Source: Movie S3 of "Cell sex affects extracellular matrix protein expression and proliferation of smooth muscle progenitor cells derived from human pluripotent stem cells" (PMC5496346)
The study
The authors differentiate male and female human pluripotent stem cell lines into smooth muscle progenitor cells (pSMCs) with one standard protocol, and compare the cells with and without the estrogen 17β-estradiol (E2).

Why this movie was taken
It is an example of the time-lapse recordings used to score mitosis and cell death by eye. It shows pSMCs derived from HuF5-iPSCs (a female induced pluripotent stem cell line), in smooth muscle growth medium (SMGS) without E2. For these assays passage 3 cells were replated on collagen IV at 20,000 cells/cm2 and imaging began the next day. Imaging is label-free, described as dark-field on an inverted wide-field microscope; grey levels report no specific molecule. The picture looks like a 3 × 3 mosaic of fields with visible seams; the paper does not explain this layout. Images were acquired every 5 min for 48 h, but the movie has only 75 frames, so the time per movie frame and the span shown are uncertain. No clock or scale bar is visible.

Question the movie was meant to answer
How often do these cells divide or die during the recording?

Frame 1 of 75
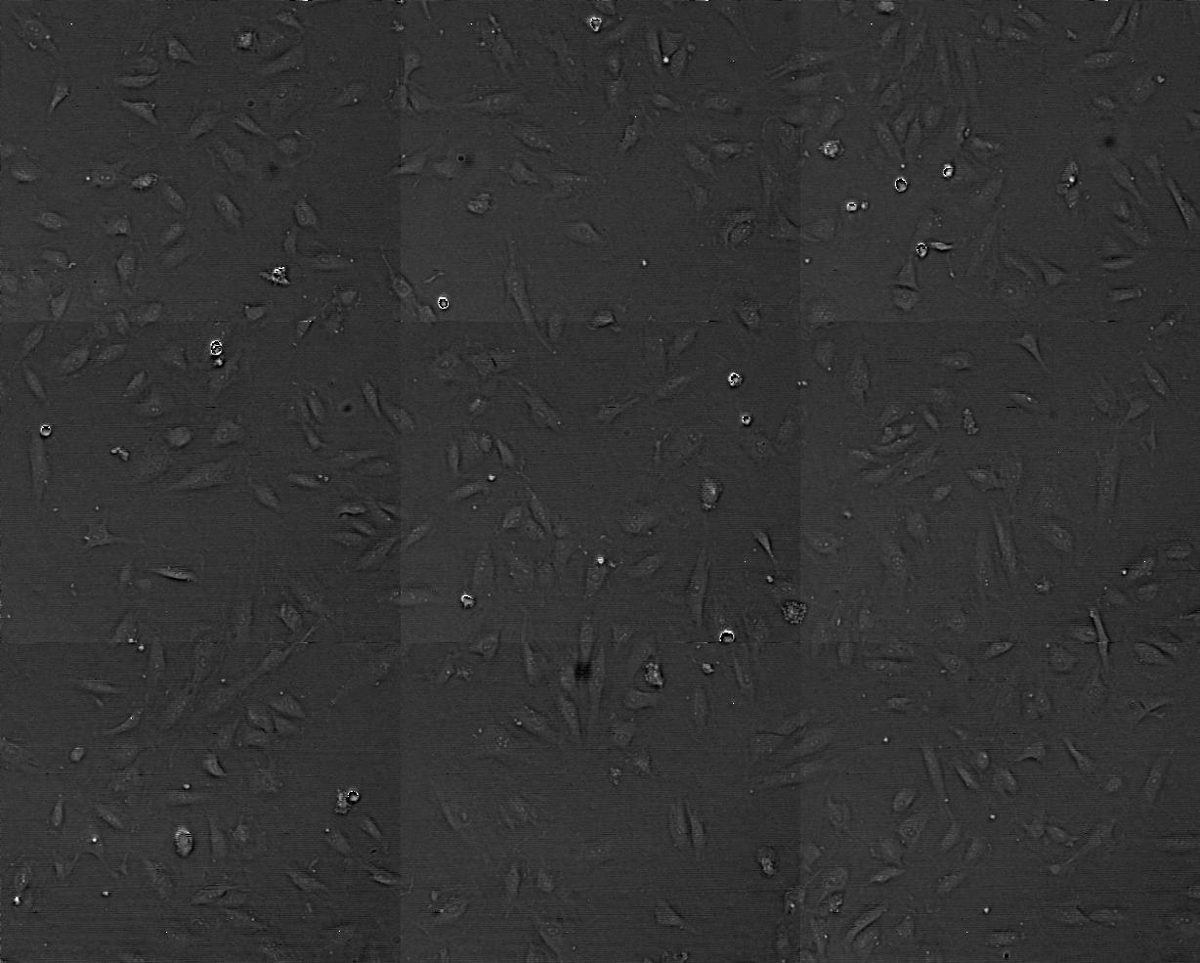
These smooth muscle progenitors, derived from a female iPSC line, have attached and spread on collagen IV about a day after replating, and they form a sparse, subconfluent population. Most are flat spindles or polygons with tapered ends and visible nuclei, as expected of mesenchymal cells gripping matrix through integrins and actin-rich adhesions. Some lie side by side in loose groups, but wide bare gaps remain, so crowding is probably not yet restraining movement or proliferation. Growth supplements like SMGS typically supply mitogens and survival factors; with no E2 added, this recording shows how the cells balance division and death without that hormone.

Scattered among the spread cells are a few dozen compact, strongly scattering bodies. The smooth, round ones could be cells that have loosened their adhesions for mitosis, or dying, dead or poorly attached cells. The rough, granular ones, including one beside a spread cell in the close-up, probably have blebbing surfaces, but in other cells blebs accompany spreading and cytokinesis as well as apoptosis (PMC6391022). They could therefore be late-spreading cells after replating or dying ones. One frame cannot settle this. A mitotic cell should split into two daughters that flatten again, whereas a dying cell should shrink, bleb or fragment without respreading. No division or death can be scored yet.

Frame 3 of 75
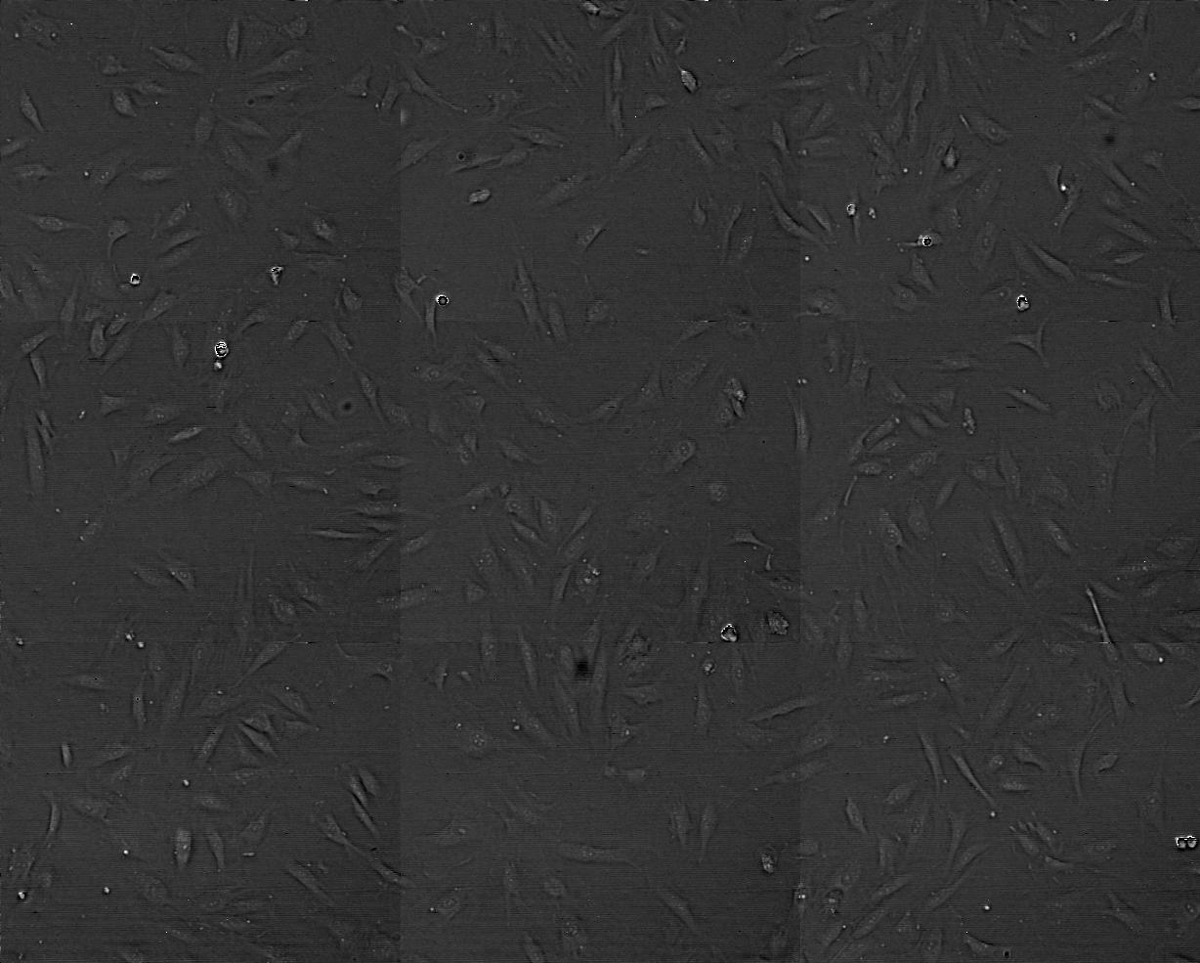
The progenitors are still settling into an adherent, migratory state: many are longer and more tapered than before, consistent with actomyosin and new integrin adhesions building front-rear polarity on collagen IV. Neighbours change position noticeably between frames, so linking individual cells is tentative.

Several compact bodies have given way to flatter cells. In the central field, a bright round body is replaced by a granular, spreading cell and then a flat one, and a pair of round bodies is replaced by more elongated cells. A rough, granular cell at the edge of the central field is also loosening and flattening where it lay. These are probably late-attaching cells, or cells flattening after a mitosis that began before recording, and blebbing here goes with spreading rather than death. Others stay compact, perhaps dead or poorly attached, while bodies that vanish may have spread or floated off.

Near one edge of the population, two touching round bodies have newly appeared where none was evident before. They are a good candidate for sister cells just after cytokinesis, to be confirmed if both respread.

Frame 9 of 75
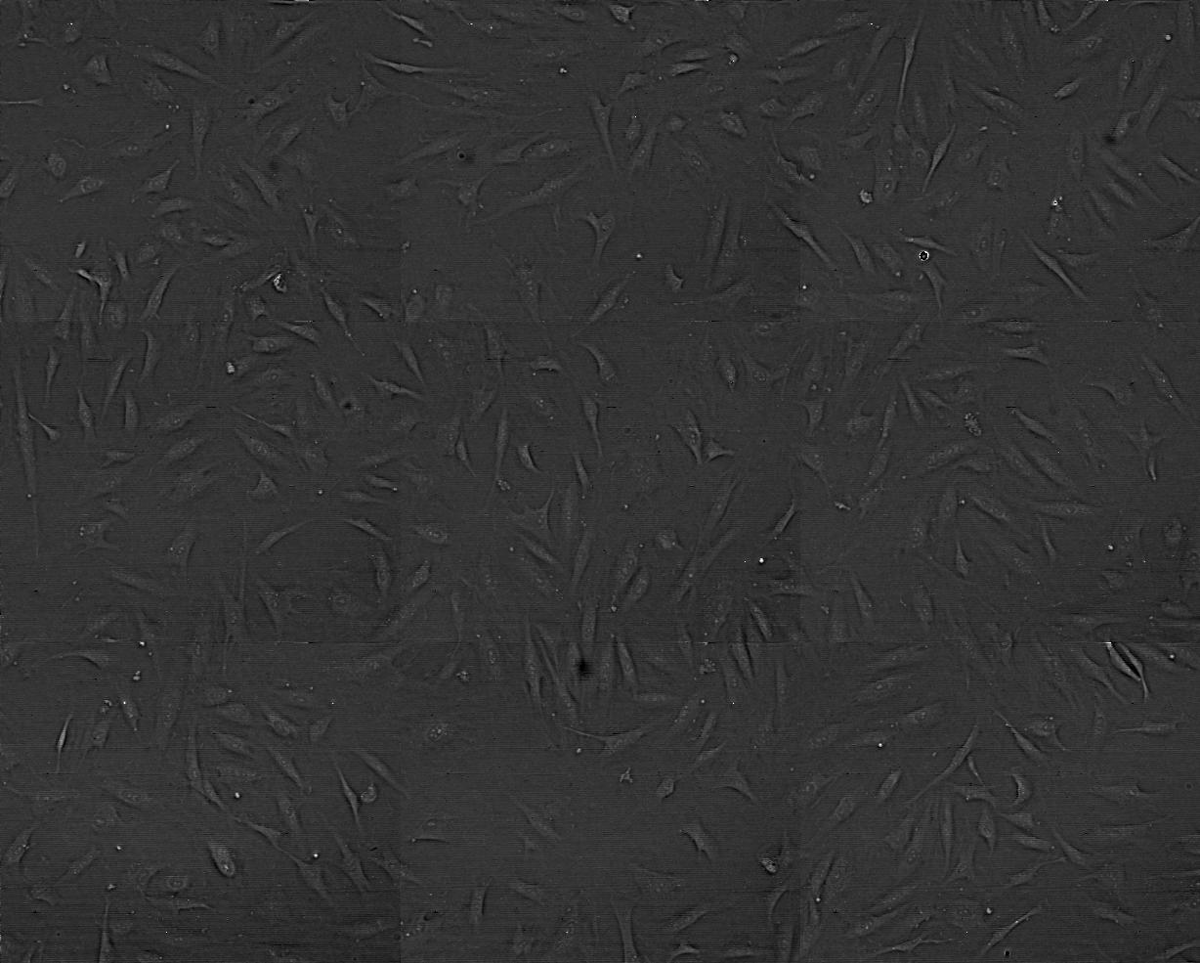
The progenitors have largely finished settling: most are now flat spindles or polygons, and far fewer compact bodies remain than at the start. They are still subconfluent and keep changing position, so they are probably still migrating.

Several round or oval bodies appeared among flat cells and were gone within about a frame, including an oval one in the left-central field. Brief rounding fits mitosis, when cells loosen their adhesions and stiffen their cortex. Two of them, one in the lower left and one in the lower right, each gave way one frame later to two small adjoining cells at or beside the same place, the first divisions with traceable daughters. If the 75 frames span the full 48 h, one frame is roughly 40 min, so a whole division could fall within one or two frames. The touching pair at the population's edge also lost its round form at once, which strengthens the sister-cell reading, although its daughters cannot be traced.

A few bodies behave differently. One large round cell stayed compact for the first four frames and then disappeared, while the small granule beside it stayed, and a second round body in the upper-central field vanished at the same time. Other compact bodies persist without spreading. These are probably dead cells, fragments or poorly attached cells. No death sequence can be followed clearly.

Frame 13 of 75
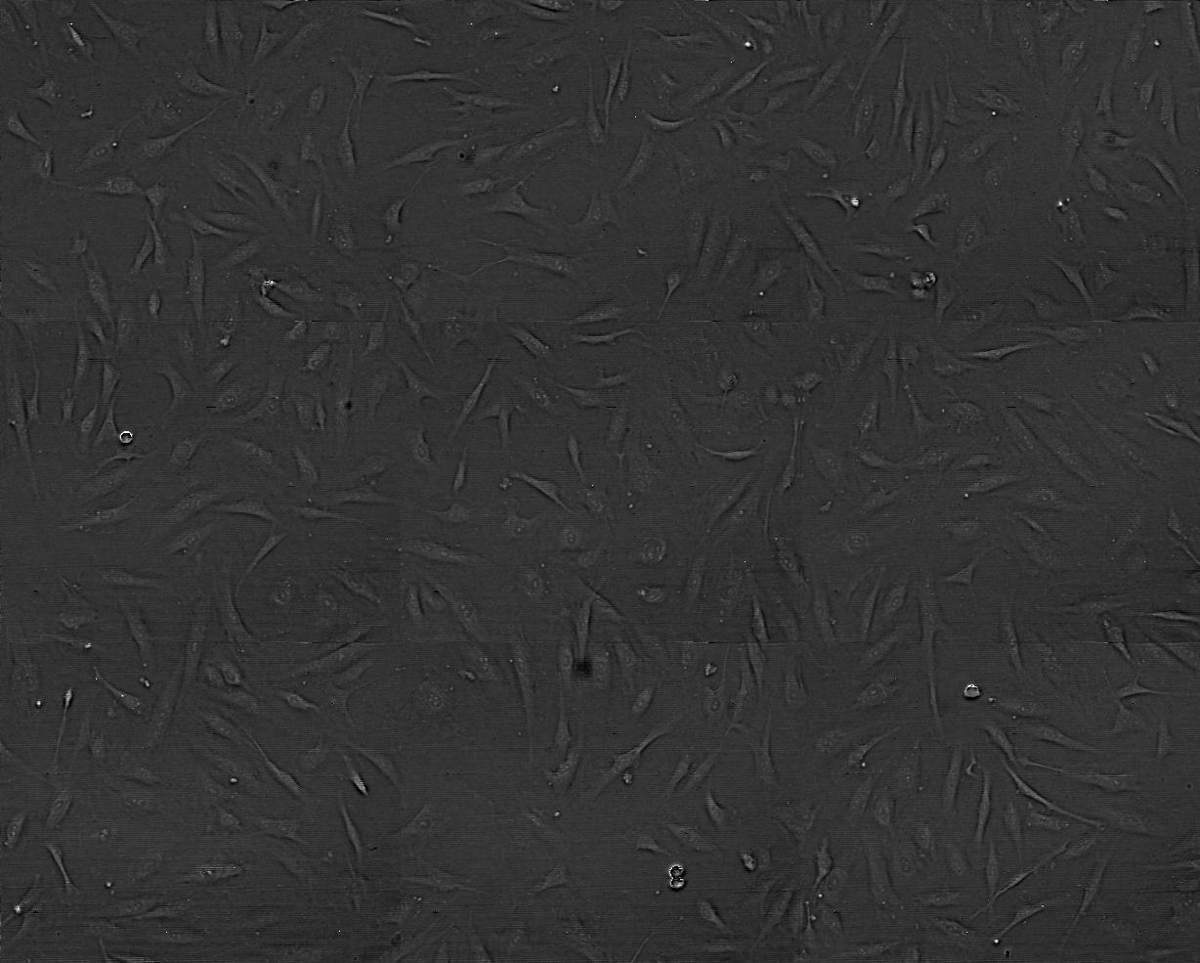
The progenitors are now clearly cycling. Single, smooth round cells keep appearing among flat neighbours and losing that shape by the next frame, with several together just before the current one. One in the right-hand field is replaced by two small cells flanking its former position, and another, near the centre-right, gives way to a close group of small, flattening cells. This is the best evidence yet for division followed by daughters regripping the collagen, and it supports reading brief rounding as mitosis, although the sampling misses the split itself. In the lower-central field, two touching round cells are probably sisters at or just after cytokinesis. The cluster of rounded cells may be chance, since nothing here shows synchrony.

A contrasting cell in the upper right stays compact in every frame, becomes granular and ends as an irregular cluster beside spread cells. That fits death and fragmentation better than mitosis, though overlapping debris remains possible. Other bright granules stay on or beside spread cells, probably debris that neighbours carry.

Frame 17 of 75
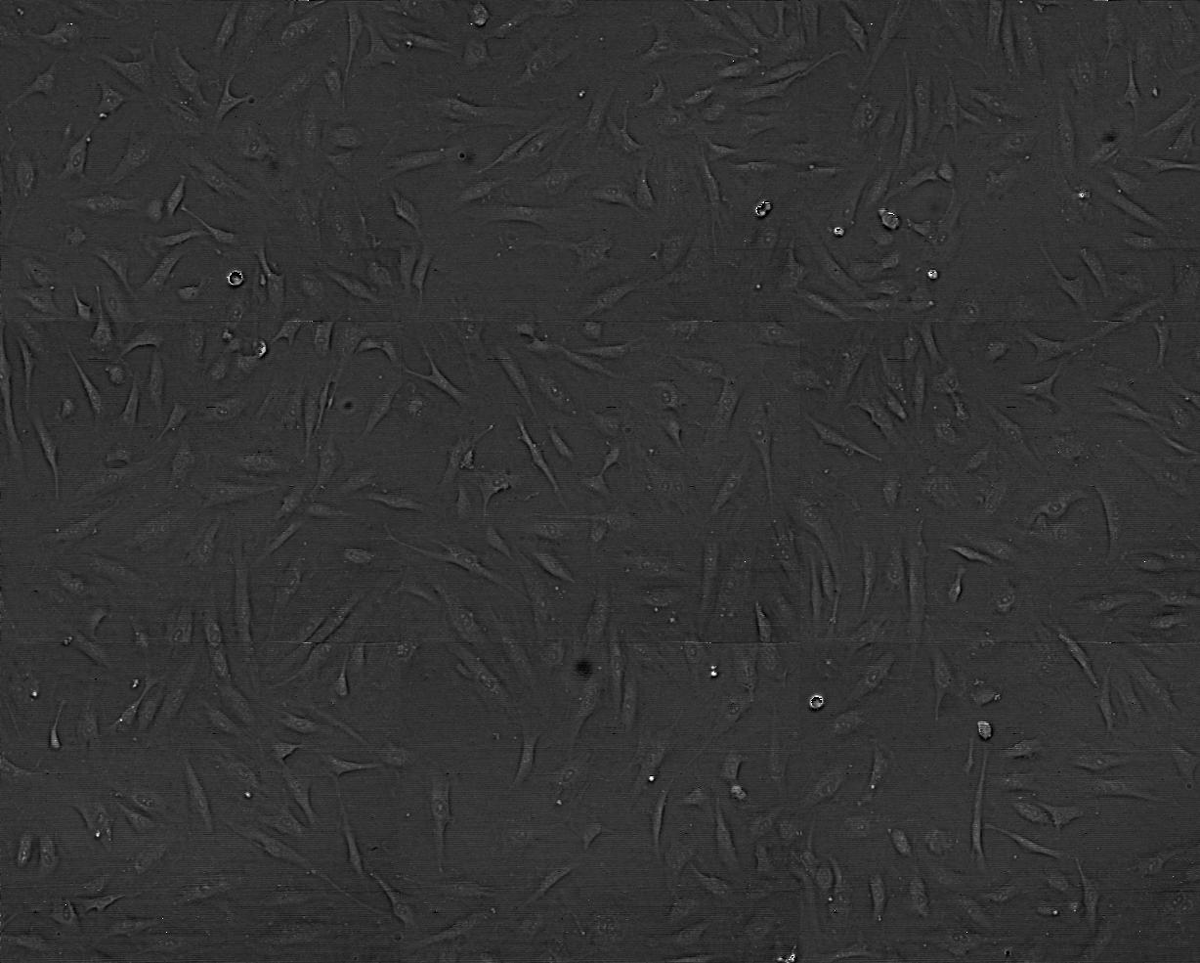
The progenitors keep entering mitosis one cell at a time across the population. Smooth round cells appear among flat neighbours in several fields, and most are gone by the next frame. One in the lower left is replaced by two small flat cells on either side of its former place. A body near the lower right lasted two frames and was lobed in both before flat cells took its place, so it is probably a pair of sisters that was slower to regrip the collagen. More round cells appeared together shortly before the current frame, but small numbers make a real rise in division rate uncertain. The touching pair noted earlier gave way within one frame to two small flat cells in the same place, without leaving fragments, as expected of sisters rebuilding adhesions on collagen.

The suspected dying cell in the upper right took the opposite course: its granular cluster shrank to a small, compact body that stayed put beside spread cells. This strengthens the death reading, probably apoptotic condensation with fragments lost or cleared, although no molecular marker confirms it. A second small bright body nearby also persists without spreading, so it is probably dead material. Rounding remains far commoner than visible death.

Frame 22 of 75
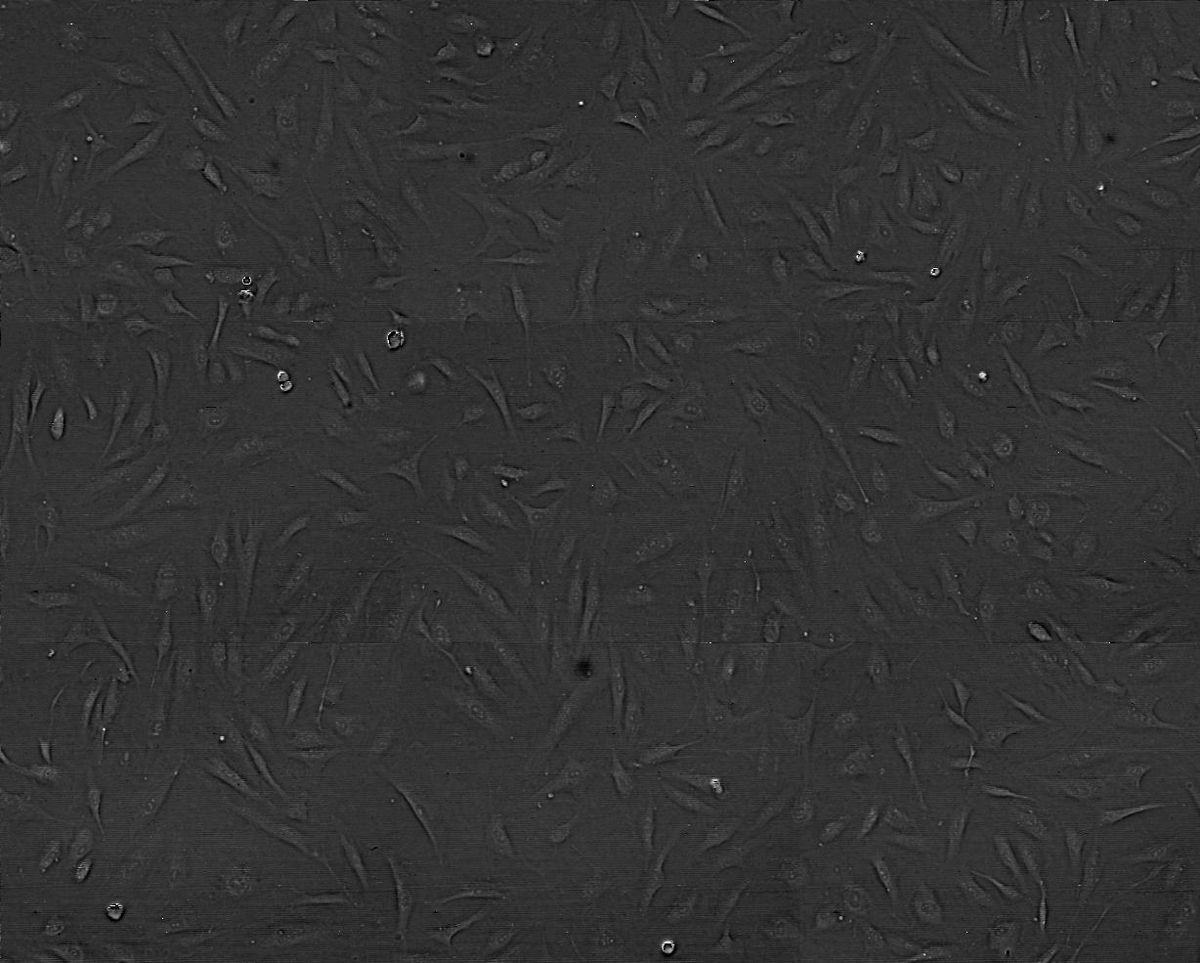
The progenitors keep dividing asynchronously. A smooth round cell in the left field gives way, one frame later, to two small flattened lobes joined end to end at the same place, so its daughters are already regripping the collagen. Two touching round bodies about a cell length away are probably sisters from a second division, just after cytokinesis. Another touching pair, at the centre-right, lost its round form within a frame and left two flatter cells. This suggests that daughters rebuild adhesions and spread quickly relative to the sampling. Single round cells elsewhere come and go just as fast, and three isolated ones are now present, including one near the touching pair.

A few compact bodies follow a different course. One appeared abruptly in the right field and has stayed small and unspread for about five frames, so it may be a newly dead cell, although debris settling there is possible. A rough body in the lower-central field also persists, too long for a typical mitosis if frames are about 40 min apart. The two remnants in the upper right remain compact too. Persistent bodies must therefore not be counted as repeated deaths. Brief rounding still outnumbers new death candidates.

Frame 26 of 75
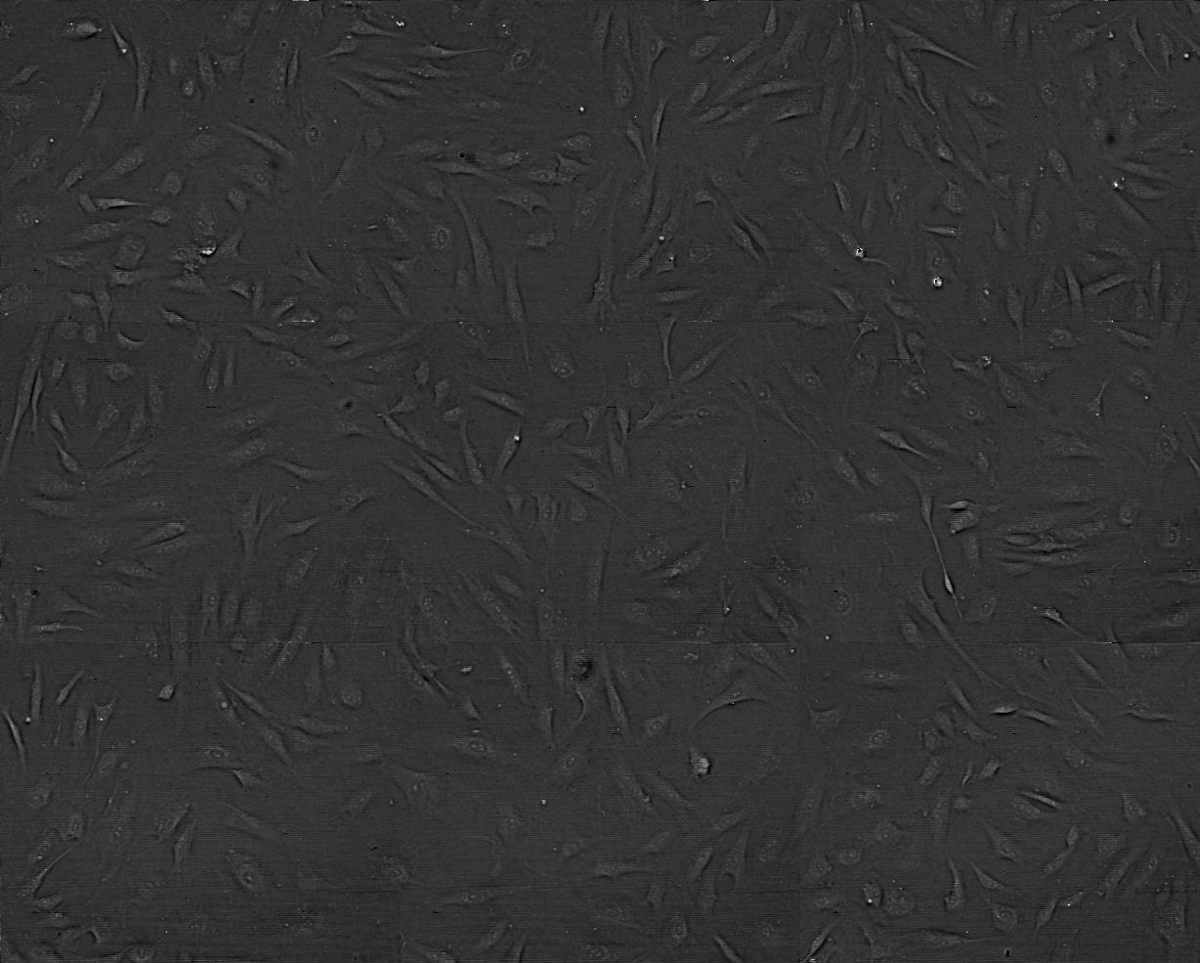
The progenitors keep dividing, and two cells now show the clearest division sequences so far. In the lower right, a smooth round cell is replaced one frame later by two adjacent round bodies at nearly the same place, beside a second touching pair, and all then lose that shape, as expected of daughters separating and regripping the collagen. In the lower-central field, another cell goes from oval to round and is then replaced, in the same place, by two flat, curved cells. That covers the whole course, from adhesion loss and rising cortical tension to two spread daughters, in about three frames. Other pairs appear and vanish as quickly. Almost no smooth round cells remain in the current frame, but such small numbers do not show that proliferation has slowed.

The persistent rough body in the lower-central field now sits at the end of a long, curved process. It is therefore either an attached, contracted cell or debris carried by one, weakening any reading of it as detached dead material. The two upper-right remnants stay compact, and no new death can be followed convincingly.

